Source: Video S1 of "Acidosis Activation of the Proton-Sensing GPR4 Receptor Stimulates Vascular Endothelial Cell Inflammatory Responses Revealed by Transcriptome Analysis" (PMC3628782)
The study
The authors expose primary human umbilical vein endothelial cells (HUVEC), carrying either an empty vector or extra GPR4, to media of different pH, then measure gene expression and how the endothelial cells interact with monocytic cells.

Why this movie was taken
It is one of six clips (vector or GPR4 cells, each at pH 8.4, 7.4 or 6.4). This one shows empty-vector HUVEC treated for 5 h at pH 8.4, a pH at which earlier work found GPR4 minimally active. The HUVEC form a monolayer on the floor of a parallel plate flow chamber; U937 human monocytic cells (1 million per ml) are pumped over it at a wall shear stress of 0.5 dyne/cm2. Single panel, transmitted light, no fluorescent marker shown. The clip lasts 15 s (225 frames), from flow lasting 5 min; its position within that run, the flow direction and a scale bar are not given.

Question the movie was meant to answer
How do the U937 cells behave over this endothelial monolayer under flow: do they pass by, roll or stay attached, and in what proportions?

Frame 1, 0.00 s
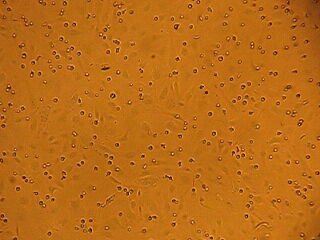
A monolayer of HUVEC lines the floor of the flow chamber and stands in for a vessel wall, while round U937 monocytic cells are carried over it or held on it. The HUVEC show only as faint, flattened and spindle-shaped outlines, whereas the U937 cells stand out as small refractile spheres, a few hundred across the field.

In inflamed vessels, endothelial selectins catch leukocyte ligands through short-lived bonds that allow rolling, then VCAM-1 and ICAM-1 bind leukocyte integrins and hold the cell firmly. Acid-activated GPR4 is thought to raise such adhesion molecules through Gs and cAMP. Here the HUVEC carry only their own GPR4 and have spent 5 h at pH 8.4, so the receptor should be nearly silent; this clip tests baseline capture. At 0.5 dyne/cm2 the drag is gentle, so even a few bonds could slow a cell.

Many U937 cells are already near the endothelium, mostly single, some in pairs or small groups. Some have dark centres and others bright ones, probably because they sit at different heights. Nearly all are still round, with no clear spreading. One frame cannot separate attached, rolling and passing cells, so this crowding is not yet evidence of adhesion; displacement over the next frames will decide.

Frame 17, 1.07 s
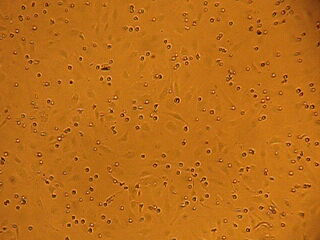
Flow is carrying most of the U937 cells past the HUVEC without capture. The endothelial outlines stay put while nearly the whole round-cell population shifts in one direction, so the crowding seen earlier was mainly traffic and not adhesion. Most cells that can be followed advance smoothly, at roughly 10 to 20 of their own diameters per second.

Speeds differ about twofold between these cells, and each keeps its pace. Different heights in the shear gradient probably explain this, since fluid moves more slowly near the wall.

One cell near the downstream limit of the view behaves differently. It arrives at about 11 diameters per second, slows from 0.33 s to about 3, and is almost still by 1.07 s. A neighbour about a diameter to its side travels on at normal speed, so the fluid there is not slow. Brief selectin tethers probably brake the cell, although a raised HUVEC edge could also obstruct it.

Three rounded cells hold their place against the current throughout, one mid-monolayer and two about two diameters apart near the monolayer edge. That is about 1% of the cells in view and fits an endothelium presenting few adhesion molecules when GPR4 is barely active, though the clip alone cannot test that cause.

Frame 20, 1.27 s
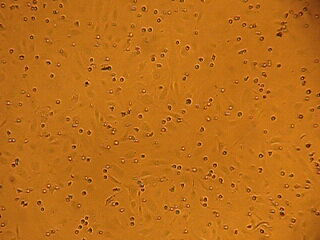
The HUVEC are still letting nearly all the U937 cells go by, and neighbouring cells now show how independently they travel. Two cells that start side by side separate as one overtakes the other, and each advances by almost equal steps. Among cells I can follow, the fastest move nearly three times as far as the slowest, roughly 8 to 22 diameters per second.

Steady motion at such different speeds best fits cells drifting at different heights in the shear gradient. Rolling bonds usually make a cell hesitate as they form and break, although very brief contacts could be missed at this frame rate.

The cell that slowed near the downstream limit of the view does hesitate in this way: it stays almost still for the whole 0.2 s while others pass beside it, so a short-lived tether is likely there. One round, U937-sized cell near the middle of the monolayer, and the two near the monolayer edge, do not move at all. They have now held for over a second and are probably firmly attached, presumably through integrins. Capture therefore remains rare, and rolling-like braking is limited to one cell that I can see.

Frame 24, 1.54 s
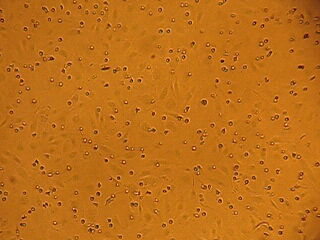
The endothelium is still failing to hold most U937 cells, and the way joined cells move supports free transport over bonding. A joined pair, or one elongated cell, near the downstream side changes its tilt as it travels, yet its centre advances in almost equal steps. Shear probably turns it because fluid flows faster higher above the wall; a cell tethered to the HUVEC would be expected to pivot about its bond or stall.

An unusually large round cell is among the slower ones, at about 12 ordinary diameters per second, but it too advances evenly. It probably drifts close to the endothelium, though bonds too brief to resolve remain possible.

The cell braked near the downstream limit of the view is still almost stationary, so its halt has now lasted about half a second, longer than a single step of traffic could explain. The round cell near the middle and the two near the monolayer edge also keep their places, as they have since the start. A dark elongated body stays fixed too, but it could be a dead cell or debris and should not be counted as captured. I see no new firm arrest.

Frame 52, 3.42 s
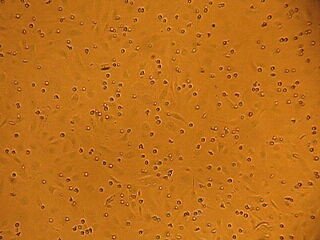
The endothelium has let nearly half a field-length of U937 stream go by without adding any new firm capture. Nearly every position occupied at 1.54 s is now empty or holds a different cell, while new arrivals keep the density similar. The crowd is therefore renewed by flow and is not building up on the HUVEC.

The large round cell crosses about a third of the field in 1.5 s and leaves downstream. Near 1.7 s it quickens by about 30%, from 12 to 15 ordinary diameters per second, then keeps that pace. It probably moved slightly higher in the shear gradient; release from weak wall contacts is also possible, but I see no pause. The cell braked near the downstream limit did let go: it creeps on and is out of view by about 1.9 s, as a reversible tether would allow.

Against this traffic, the round cell near the middle and two near the monolayer edge are in the same places about two seconds later. All three are still round, so they have not visibly spread. With about 270 cells in view, firm holding is about 1%, consistent with low baseline adhesiveness; the pH 6.4 and GPR4 clips are needed to attribute that to the receptor.

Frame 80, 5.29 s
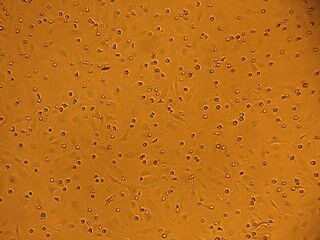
Most U937 cells keep travelling over the HUVEC without being caught, and their tracks look like free drift just above the endothelium. Four followed over the last second, three single cells and a joined pair, advance in nearly equal steps at roughly 14 to 17 diameters per second. The pair tumbles as it goes but does not stall, so neither member appears tethered.

Diameters per second allow a rough check. If the medium is about as viscous as water, this shear should carry an unbound cell near the wall at some 15 to 25 diameters per second. Selectin rolling is usually many times slower, so sustained rolling is unlikely for these cells.

The small group of held cells near the monolayer edge shows what an interaction looks like. A passing cell runs into one of its two members at about 4.6 s, edges around it and stays nearly still beside it until about 5.0 s. It then slips free at about half the normal speed. It may have been briefly tethered to the held cell or to the HUVEC, or simply blocked.

The round cell near the middle and both members of that group have not moved since the start, so firm holding remains about 1%, with no new lasting arrest.

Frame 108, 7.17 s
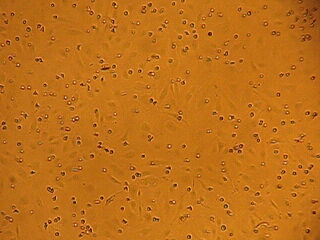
The HUVEC still let nearly all U937 cells pass, but one new cell is now caught. At about 6.7 s a round cell enters the gap between the two held cells near the monolayer edge, loses its speed within about 0.2 s and lodges against the downstream one. It then stays there while others stream past, so the group grows from two to three. Contact with an already bound U937 cell probably helped stop it. In other flow assays L-selectin binding PSGL-1 lets adherent monocytes catch bystanders (PMC6527602), though a sticky patch of HUVEC or simple lodging could do the same.

Elsewhere a thinner stretch of the stream passes over mid-monolayer, where the number of cells falls by about a quarter. The endothelial outlines there are left almost bare, with no residue of captured cells except the round cell that has held near the middle since the start. The suspension probably arrives unevenly, so this thinning reflects supply and not detachment.

Four of some 270 cells are therefore held, about 1.5%. The dark elongated body and a few slender shapes also stay fixed; the slender ones are probably HUVEC edges or debris.

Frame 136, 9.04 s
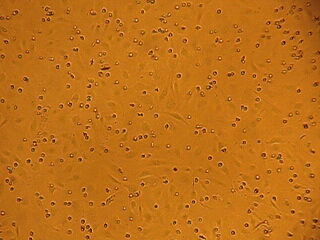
A second new arrest joins the small cluster near the monolayer edge, although the HUVEC still let nearly all U937 cells go by. This cell approaches at ordinary speed, brakes from about 7.5 s and stops by 7.8 s, moving little more than its own diameter as it slows. It comes to rest about one and a half diameters from the nearest held cell, centre to centre, without clear contact. It was therefore probably caught by the HUVEC or matrix beneath it, which suggests a locally adhesive patch. Meanwhile another cell slows against the most upstream member for about 0.3 s and then slips round it, so not every collision ends in capture.

The cluster now has four round cells: two present from the start, one held for about 2 s and one for just over 1 s. With the cell that still holds near the middle, five are firmly attached, about 2% of those in view. All remain round.

Elsewhere the thin stretch over mid-monolayer filled with new arrivals within about a third of a second. That quick refilling supports uneven supply as the cause of the thinning, since detachment would not bring in new cells.

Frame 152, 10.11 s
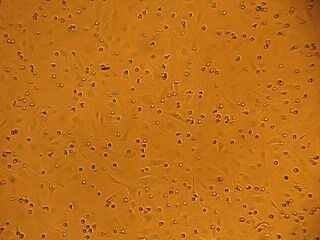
The U937 cells away from the cluster keep drifting over the HUVEC without being caught, and one single cell shows this for the whole interval. It crosses nearly a third of the field in about one second, in equal steps at roughly 16 to 18 diameters per second, within the range estimated for an unbound cell near the wall. A slower neighbour, at about four fifths of that speed, is just as steady for as long as I can follow it.

A faster joined pair draws level with another slow cell, forming a brief clump that is carried on downstream. Clumps like this therefore probably arise from overtaking and not from capture on the endothelium.

The small cluster near the monolayer edge is the exception: all four of its round cells stay put throughout while others stream past, including the two caught between about 6.7 and 7.8 s. The round cell near the middle also keeps its place. Five held cells make up about 2% of those in view, and none has let go. I see no new arrest and no clear rolling in this second.

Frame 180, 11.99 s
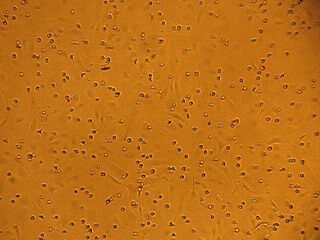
The endothelium again lets the U937 stream pass, except at the small cluster near the monolayer edge and the single held cell near the middle. All four cluster cells keep their places as others pass. Its two later arrivals have now resisted the flow for about 5 and 4 s, and the other two since the start. That is too long for a brief selectin tether and probably means firm, integrin-mediated attachment, though they remain round.

Near the downstream limit of the view, a cell brakes abruptly at about 10.2 s to some 3 diameters per second and creeps out of view by 10.8 s. An earlier cell slowed in almost the same place, which hints at a stretch of HUVEC that tethers cells weakly or stands in their way.

Elsewhere, two cells travelling in file cross much of the downstream region in nearly equal steps, the leader slightly faster, at roughly 17 to 19 diameters per second. Other single cells move just as steadily at about 14 to 18. This supports free near-wall drift for most cells, although very brief contacts could be missed. Firm holding stays at about 2%, with no new firm arrest and the cluster unchanged.

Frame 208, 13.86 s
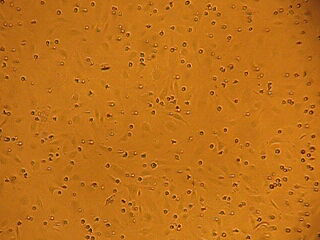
The HUVEC still leave almost all U937 cells uncaught, and an unusually large round cell gives a long, clean track. It crosses well over a third of the field in 1.9 s in nearly equal steps, at about 16 ordinary cell diameters per second, with no pause. That pace lies within the range estimated for an unbound cell near the wall, so it is probably drifting and not rolling on selectins.

Near the downstream limit of the view, two other cells do slow, one from about 12.8 s and another from 13.4 s, from roughly 10 to 3 or 4 diameters per second. They brake close to where two earlier cells did, while neighbours pass at ordinary speed. This looks like short rolling or weak tethering on one patch of endothelium, though a raised HUVEC edge is not excluded. Close by, several cells close into a tight group, but all keep moving as a faster pair catches up with slower neighbours, so that crowding reflects unequal drift speeds.

In the small cluster near the monolayer edge, all four round cells keep their places, its two later arrivals now for about 7 and 6 s, and the cell near the middle still holds. Firm holding therefore stays near 2%, with no new arrest.

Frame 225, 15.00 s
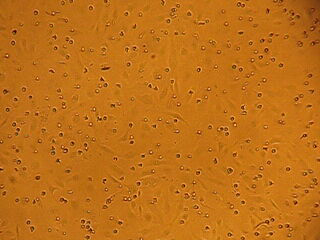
The endothelium ends the clip passing nearly all U937 cells and holding five. The tight downstream group is carried out of view within about 0.7 s, confirming that crowding, not capture, brought those cells together. A second unusually large cell crosses almost a quarter of the field without a visible pause, at about 15 to 17 ordinary diameters per second, consistent with drift near the wall. The last cell that slowed near the downstream limit creeps on at about 4 diameters per second and leaves, so that contact was again reversible.

In the small cluster near the monolayer edge, four round cells keep their places. Two have held since the start and two for about 8 and 7 s; the cell near the middle has held for the whole 15 s. They are probably integrin-held, yet still show no spreading.

Firm holding is thus about 2% of the cells in view, up from about 1% at the start. At these speeds the field renews roughly every 4 to 5 s, so several hundred cells passed while only two were newly caught, both in the cluster. Capture per passing cell is therefore well under 1%. That fits weakly adhesive HUVEC; linking it to quiet GPR4 requires the other clips.

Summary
The HUVEC act as a vessel wall that could catch U937 cells through selectins and integrin ligands, but at pH 8.4 they catch few. From 0.00 s, flow carries a dense stream of about 270 cells in view over them. Most advance in nearly even steps at about 15 diameters per second (usually 9 to 21, with extremes of roughly 5 to 25), which fits drift near the wall in a shear gradient. Joined pairs tumble without stalling, and crowds form by overtaking and are carried away (13.86 to 15.00 s). The field renews about every 4 to 5 s.

Three round cells are held from the start, one mid-monolayer and two near the monolayer edge. Two more are captured beside that edge pair, one at about 6.7 to 6.9 s and one at 7.5 to 7.8 s, and both stay to the end. Four other cells slow to about 3 or 4 diameters per second near the downstream limit of the view (from 0.33, 10.2, 12.8 and 13.4 s), then leave.

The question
Nearly all U937 cells pass by, about 98 to 99% of those in view at any moment. Firmly attached cells rise from three to five, or about 1 to 2%. Two new arrests among several hundred passing cells make capture per cell well under 1%. Rolling is not common: only four short slow-downs, each under about 1.5 s in view, look like it, along with a cell that lingered in the cluster for under half a second (4.6 to 5.0 s). Briefer contacts could be missed. In single companion clips, stationary round cells number about one with GPR4 at pH 8.4, roughly 15 to 20 with vector at pH 6.4, and at least 30 with GPR4 at pH 6.4. That ranking fits acid and GPR4 raising adhesion, but one field per condition cannot prove it, and the vector clip alone cannot show that pH or GPR4 causes its low capture.

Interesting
1. Both new arrests join one small cluster. The first lodges against a held cell, as in capture by bound leukocytes (PMC6527602); the second stops about one and a half diameters away, which suggests a sticky HUVEC patch or exposed matrix. Confidence in the growth is high, in the cause low. Blocking L-selectin or PSGL-1, and staining the same spot for E-selectin, VCAM-1 and matrix, would help separate these.

2. All four edge slow-downs occur within a few cell diameters of each other while neighbours pass at normal speed. Weak selectin tethering on one endothelial patch, or a raised HUVEC edge, could explain this. Confidence is high for the slowing, low for the cause. Imaging further downstream, measuring cell height and blocking E-selectin would test it.

3. The held cells stay round for up to 15 s. Integrins may hold them without triggering spreading, or 15 s may be too short. Longer imaging with integrin-blocking antibodies, or manganese to activate integrins, would test it.

4. A few unusually large round U937 cells pass uncaught (0.00 to 3.42 s, 11.99 to 15.00 s). They could be polyploid, close to division, or fused; DNA and membrane staining would tell.

